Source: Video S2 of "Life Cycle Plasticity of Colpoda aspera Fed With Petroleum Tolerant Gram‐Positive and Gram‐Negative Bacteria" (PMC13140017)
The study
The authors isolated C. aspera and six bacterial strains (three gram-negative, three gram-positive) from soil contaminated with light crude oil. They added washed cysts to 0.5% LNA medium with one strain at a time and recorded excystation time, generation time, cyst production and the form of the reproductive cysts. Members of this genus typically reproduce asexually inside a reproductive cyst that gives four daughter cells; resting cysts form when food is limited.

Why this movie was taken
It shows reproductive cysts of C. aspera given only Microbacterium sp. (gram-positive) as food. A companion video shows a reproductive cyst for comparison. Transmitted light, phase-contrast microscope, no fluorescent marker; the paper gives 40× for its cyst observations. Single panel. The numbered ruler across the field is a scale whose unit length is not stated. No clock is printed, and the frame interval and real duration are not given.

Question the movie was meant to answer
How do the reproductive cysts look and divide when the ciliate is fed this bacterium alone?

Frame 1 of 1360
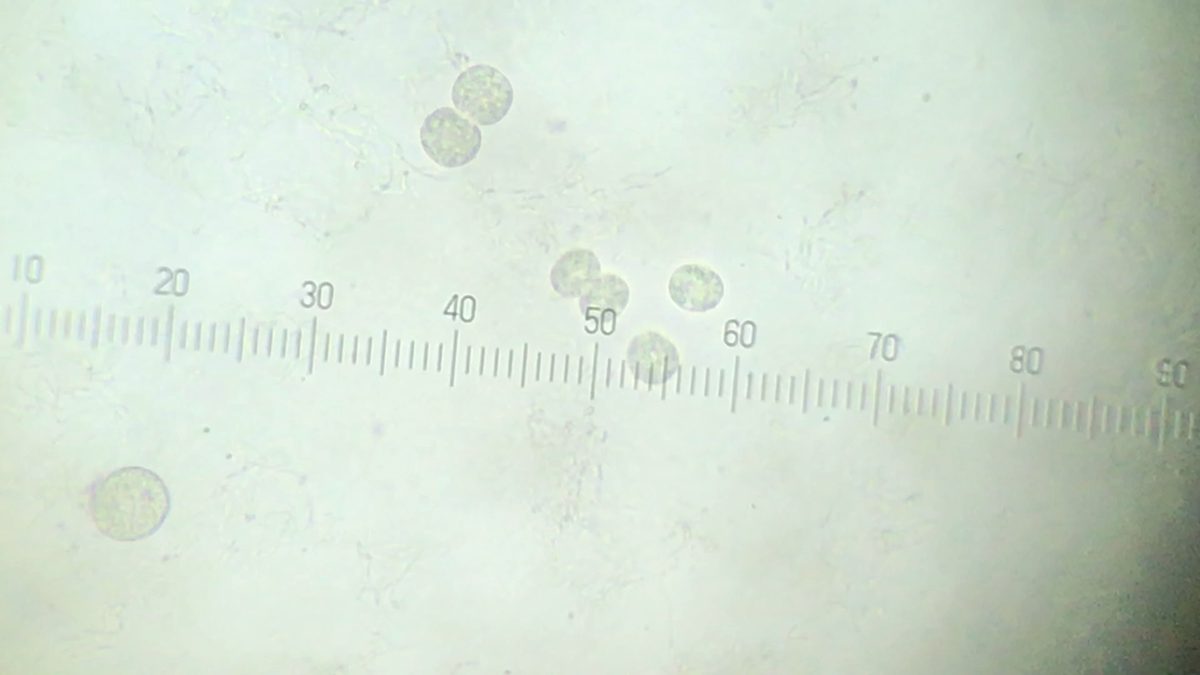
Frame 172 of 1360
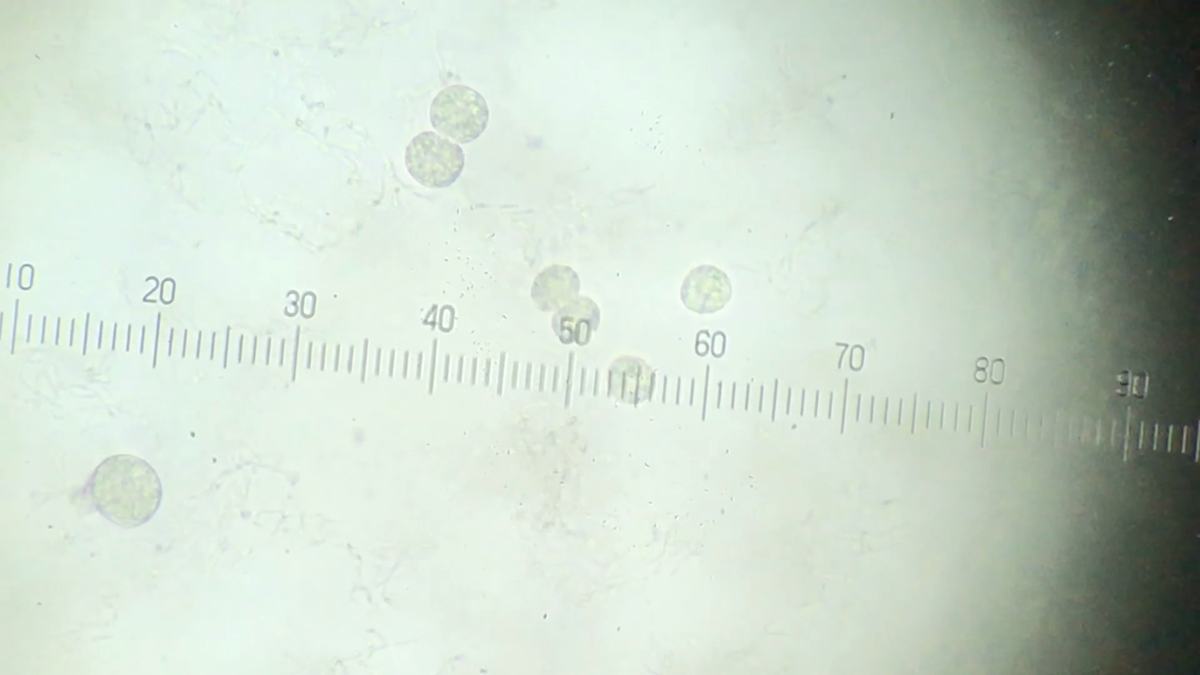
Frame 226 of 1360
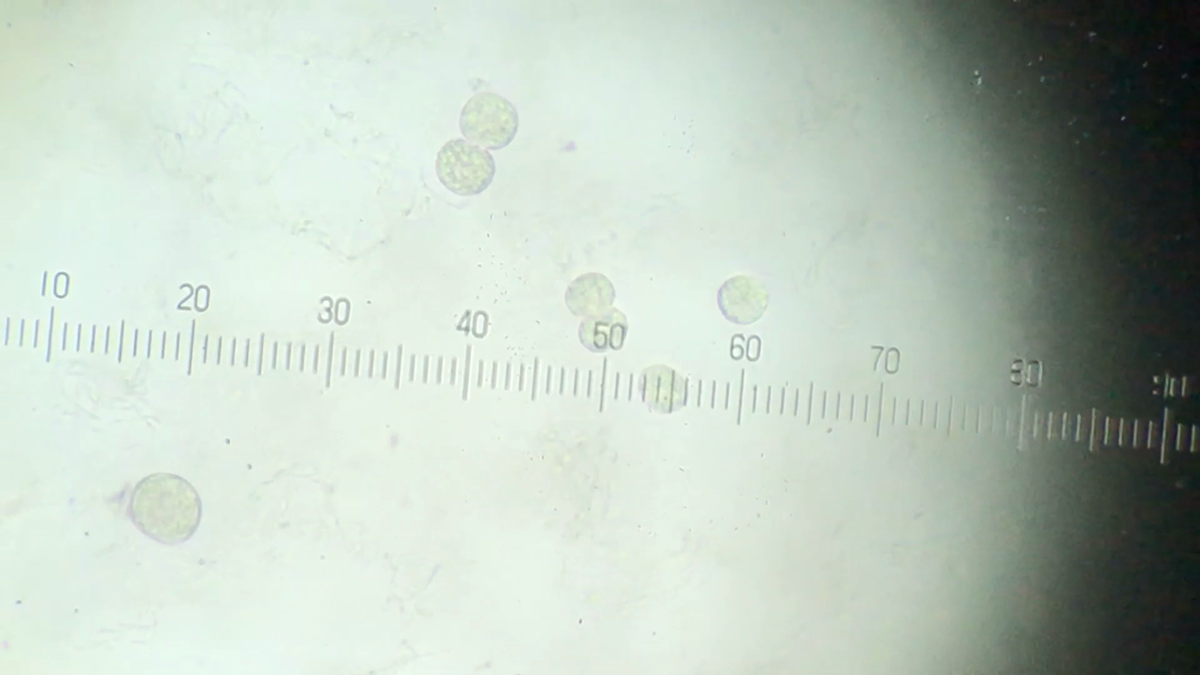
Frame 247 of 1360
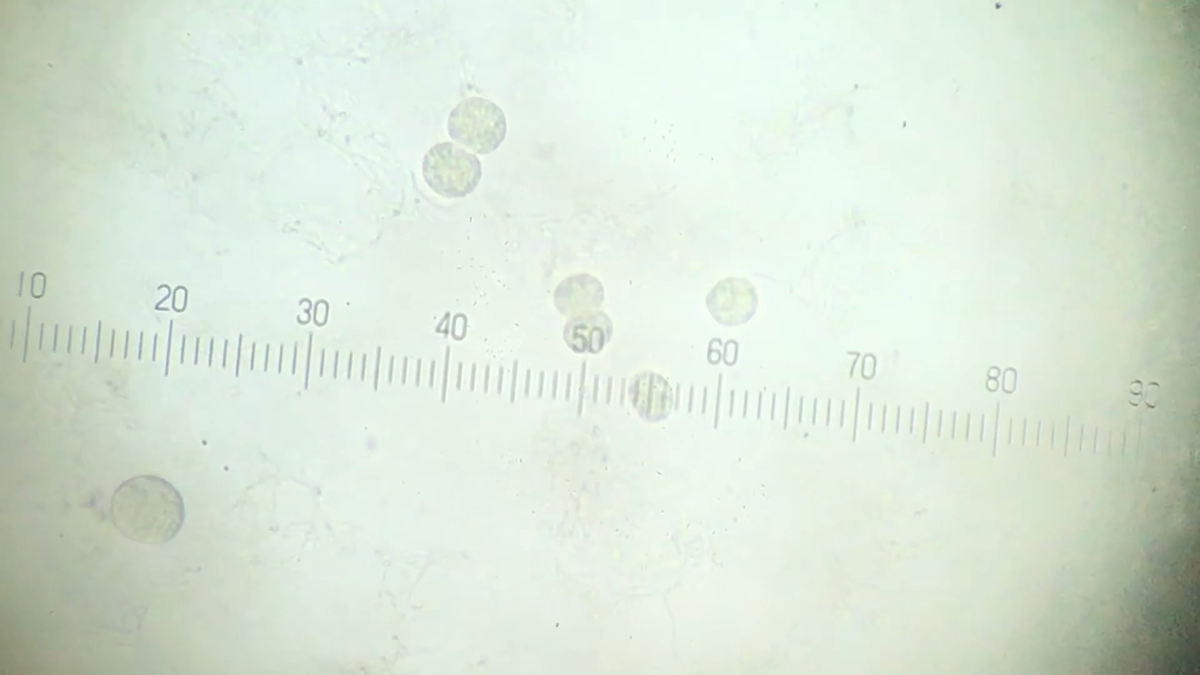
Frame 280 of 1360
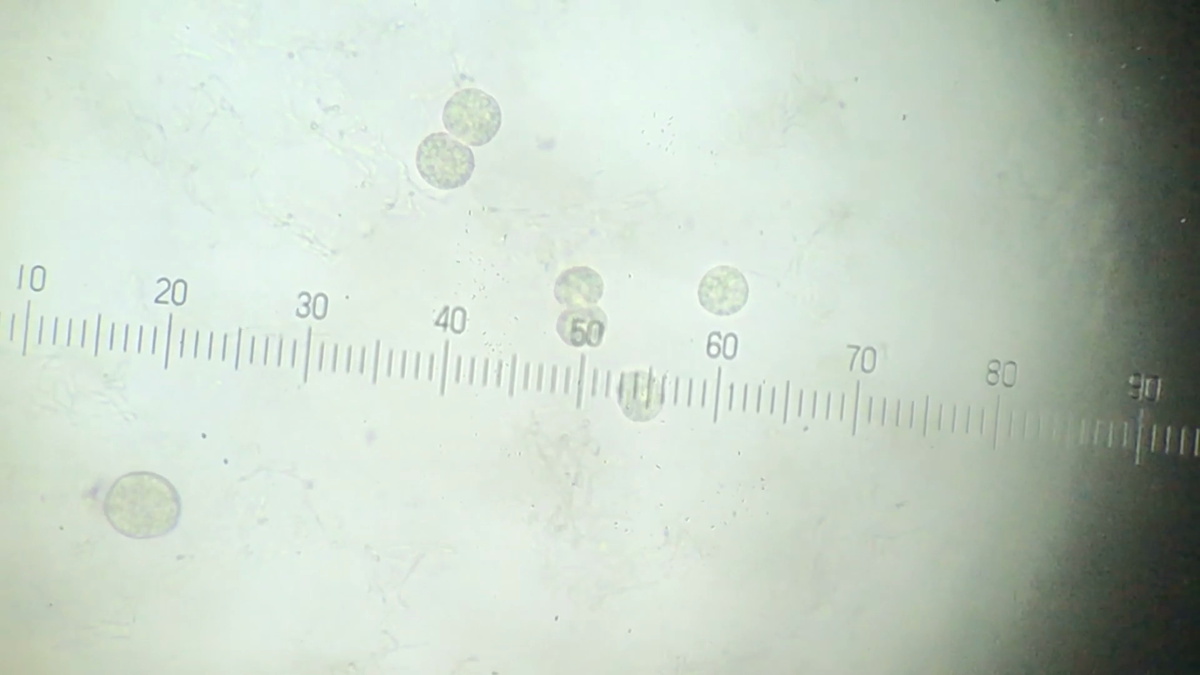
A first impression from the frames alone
Divided-looking cells are separate spheres with no shared cyst wall. Seen: each cell of both pairs has its own rounded outline. The two small singles lie apart from the smaller pair, and no common envelope is traceable at any focus. Known (background): the genus typically divides inside a reproductive cyst giving four daughters. Inference: on Microbacterium alone, division may proceed naked or within a very weak wall that is lost early, leaving daughters as loose spheres. If food quality changes the form of the reproductive cyst, that would be an unusual diet effect. Parentage was not followed, so settled or aggregated cells remain possible.

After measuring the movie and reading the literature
Cell pairs without a visible common cyst wall
In one film of a soil ciliate fed a single bacterium, neither of two touching cell pairs shows a closed common wall, but the control film on ordinary division shows touching wall-free spheres too, and the paper already draws the daughters as separate spheres.

The claim that matters, that this ciliate divides without a cyst wall when fed Microbacterium, cannot be tested here. No division or release is recorded, ancestry is unknown, and there is no wall stain. What follows concerns one movie with two touching pairs, two small singles and one larger cyst.

Colpoda normally divides inside a reproductive cyst. In this film no closed common wall is visible around 0 of 2 pairs, that is, neither pair has one, even in averages of up to 370 aligned frames. The larger pair is two complete, equal circles: two bodies in 168 of 168 usable frames, radius about 29 px. The smaller pair is less certain. Two bodies are found in 89 of 107 usable frames, but in one stretch of focus a smoother analysis gave a single dumbbell in 13 of 14. The ruler number lies on it, and overlap in depth is possible. I therefore do not claim that it is a cell caught dividing.

One rigid wall around all four small bodies is excluded, because 1 of the 2 singles, the lower, moves about 100 px away and back; the right one moves little in the same windows.

Evidence against the reader's description also exists. A thin arc, present in 5 of 5 time blocks, lies just outside the lower cell of the large pair for about a quarter turn. It may be shed wall, jelly or debris. Its circle would cut the upper cell, so it does not demonstrably enclose both.

The companion movie weakens any diet reading. It also has touching, separate spheres, with two bodies in 120 of 120 usable frames for the pair measured. Its cysts contain partitions but show no wall distinct from the cell edge. A close thin wall could therefore be present and unseen in either film.

Sizes give modest support to two rounds of halving: radii near 36, 29 and 24 px, or volumes about 1 : 0.52 : 0.3. The singles are larger than a quarter, and the largest value rests on one cyst that is often out of focus.

The authors already use this field as Figure 2E, draw separate daughters and propose two-step reproduction. The remaining supplements hold nothing on cysts. The nearest independent paper opened pictures two- and four-cell reproductive cysts in C. steinii, within a wall. What is left as new is small: the partial arc, of unknown nature. A wall stain with time-lapse from rounding to release would decide.

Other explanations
(1) Settled or aggregated unrelated cells or cysts, about 35%. FOR: S1 has a like touching pair and clusters; the lower single moves away from and back to the group. AGAINST: the stepwise sizes; both small-pair members stay together throughout.
(2) Common thin wall or jelly round a pair, not resolved, about 10%. FOR: the arc and terminal debris at the large pair; walls in S1 are not resolved either. AGAINST: the arc circle cuts the upper cell; nothing comparable at the small pair. A rigid wall round all four small bodies is excluded by the lower single's movement.
(3) Conjugation or simply small, poorly fed cells, about 5%: no specific evidence, not excluded.
(4) Outlines as focus artefact: rejected for the large pair (168 of 168); open for the small pair, where overlap in depth and the ruler number interfere.

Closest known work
Nearest: PMC13140017 (source, opened): same field, separate daughters drawn, two-step diet effect claimed. Left as new: only the partial arc and the remark that no closed common wall is visible, neither of which shows a mechanism. It cites Padnos et al. 1954 for occasional digenic cysts and Lüftenegger et al. 1985 for tetragenic ones (originals not opened). PMC11237667 (opened by passages): Colpoda divides inside a cyst wall; two- and four-cell reproductive cysts pictured in C. steinii; no diet effect. PMC4070682 (opened by passages): C. cucullus leaves a ruptured outer wall; resting cysts only, a loose analogy for the arc. PMC2873486 (opened by passages): Glauconema, another ciliate with both cystic and non-cystic division. PMC9595136 (opened by passages): most colpodids can divide in cysts. PMC8612162: opened, no matching passage.

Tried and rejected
A joined small pair: suggested in frames 115-160, not upheld over all foci (89 of 107 frames give two bodies); kept only as a possibility. That rerun used a different smoothing and length gate, and few frames in the 115-160 window passed, so it does not directly repeat a check. Dark junction rim as a general sign of separation: fails over all foci even for the large pair. First registration gave no output, rerun as a check. Peak tracking merged both pairs and late right-cell points jumped, so no pair-separation time course is claimed; small-pair orientation was noisy and is not used. Polar and constant-gap searches for a closed envelope found only the arc and end debris. Six-plus searches found no open paper on wall-less division in Colpoda or a Microbacterium effect; older literature is not covered.

